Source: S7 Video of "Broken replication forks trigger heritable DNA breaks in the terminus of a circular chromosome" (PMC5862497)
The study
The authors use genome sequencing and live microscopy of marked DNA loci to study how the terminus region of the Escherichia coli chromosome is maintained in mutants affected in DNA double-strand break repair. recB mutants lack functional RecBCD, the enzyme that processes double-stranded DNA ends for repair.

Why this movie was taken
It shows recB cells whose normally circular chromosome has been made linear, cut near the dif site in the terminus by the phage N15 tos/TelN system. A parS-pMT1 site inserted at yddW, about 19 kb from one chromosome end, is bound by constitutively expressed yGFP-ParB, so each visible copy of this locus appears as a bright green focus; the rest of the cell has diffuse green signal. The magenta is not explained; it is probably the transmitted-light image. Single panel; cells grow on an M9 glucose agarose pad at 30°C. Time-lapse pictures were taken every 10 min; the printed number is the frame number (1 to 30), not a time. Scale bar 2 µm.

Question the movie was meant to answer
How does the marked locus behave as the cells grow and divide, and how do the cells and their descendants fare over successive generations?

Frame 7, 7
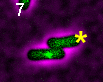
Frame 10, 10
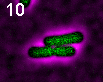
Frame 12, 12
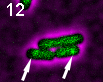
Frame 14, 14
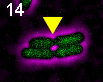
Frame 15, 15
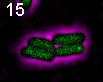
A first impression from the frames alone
A recB lineage without a detectable yddW focus grows through three rounds of division. Seen: no distinct ParB focus appears in this branch from clock 6 on. The asterisked cell still divides (clocks 13-15), both its daughters divide (clocks 19-25), and three of its four granddaughters are dividing or divided by clock 30. Established: circular-chromosome recB cells that lose the terminus locus generally stop dividing, which has been linked to HipA toxin acting after loss of hipAB. Inference: with a linear chromosome the loss may be confined to one arm end, leaving essential or antitoxin genes on the intact arm. A broken arm whose forks simply run off the end may also be tolerated for generations.

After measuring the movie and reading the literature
Cells missing one chromosome end keep dividing
In one family of repair-deficient bacteria with a linear chromosome, a cell that lost the mark near one chromosome end divided for about three rounds, which the source paper already reports and explains by the survival of an antidote gene on the other end.

What cannot be tested here comes first: there is one focus-less family with this genotype, no z-stack and no DNA assay, so loss of the DNA and the state of hipAB are inferred.

When recB cells cannot process a broken DNA end, one daughter may lack a marked chromosome end. In this movie the chromosome is linear and the mark, yddW, lies near one end. The asterisked daughter of frame 6 shows no lasting focus, and neither do its descendants. It divides, both its daughters divide, and three of four granddaughters divide by frame 30, so 6 of 7 cells; the last of these divisions is seen only as a gap in green in frame 30.

The focus score separates the two branches but with overlap: 5 of 47 focus-less readings against 36 of 45 in the focus-carrying branch exceed 1.8, a cut chosen afterwards, on hand-placed axes. An earlier, wider mask put 36 of 47 focus-less readings above a shuffle null, which I reject because uneven brightness alone beats that null. Local contrast of the brightest focus-less spots resolves most of them: 13 of 14 lie at 1.31-1.72 against 1.71-2.54 for real foci, and the fourteenth is the neighbour's own focus. One spot at 1.72 touches the weakest real focus, so a brief faint focus is not strictly excluded.

In the two contrasting genotypes, 2 of 2 focus-less cells that I could follow did not divide: one with loss of ydeV on the hipAB end of a linear chromosome, for 28 frames, and one with a circular chromosome, for 30 frames. Other focus-less cells there were too crowded to follow.

The best explanation is that the fork on the yddW arm broke while the other ran to its end. The truncated copy lacks yddW but keeps hipAB across the cut, so the HipA toxin stays neutralised. The first reader's inference matches this.

It is also the authors' published account. The S7 legend lists the divisions at 14, 20, 23 and 29; the text says at least three generations; Fig 6B outlines this lineage; Table 3 gives 59.6% focus-less for yddW against 20.7% for ydeV; Fig 6C and S4 Fig show depletion on one side of the cut; and S6 Fig draws the mechanism. The 2017 paper showed focus-less circular cells dividing once hipA was removed in a dif mutant. Nothing is left as new.

One mismatch remains: double arrows in frame 2 imply two foci, while the Discussion reports no duplication before loss; the pixels do not settle it.

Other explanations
(1) Locus present but undetected, about 7%: for, the score distributions overlap, dim frames exist and one spot (1.72) touches the weakest real focus (1.71); against, the sister branch regains foci in the same frames while this branch shows no lasting focus over 25 frames. (2) Division on leftover products alone, about 2%: the S6 Fig legend says such cells multiply until an essential protein runs short, so this may set the limit, but does not by itself separate yddW from ydeV losers. (3) Mutation of parS or ParB without arm loss, about 1%: diffuse green persists, so ParB is still made, and initial events occur in 17.5% of divisions (405 counted), too often for mutation (established knowledge). (4) Lineage mix-up: would affect mainly the frame-30 division; the authors' outlines agree with mine up to frame 26.

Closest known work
PMC5862497 (source; passages, figures and supplements opened): the same cells, statement and explanation; nothing differs. PMC5638614 (2017; passages opened): circular dif hipA recB focus-less cells divide for several generations, and arrest in recB is attributed to hipAB loss; differs in circular chromosome and deleted hipA. PMC12624138 (abstract opening seen only): TelN protects hairpin ends; not this result. Nothing is left as new.

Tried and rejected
Wide-mask score and pixel-shuffle null: 36 of 47 focus-less readings passed the null, from uneven brightness and leakage; replaced by a neighbour-excluding score, then local contrast. One- versus two-focus Gaussian fits were poor in frames 1-4, so no claim on duplication. Automatic segmentation not attempted because cells touch. Division of later focus-less cells in S6 not counted because of crowding.

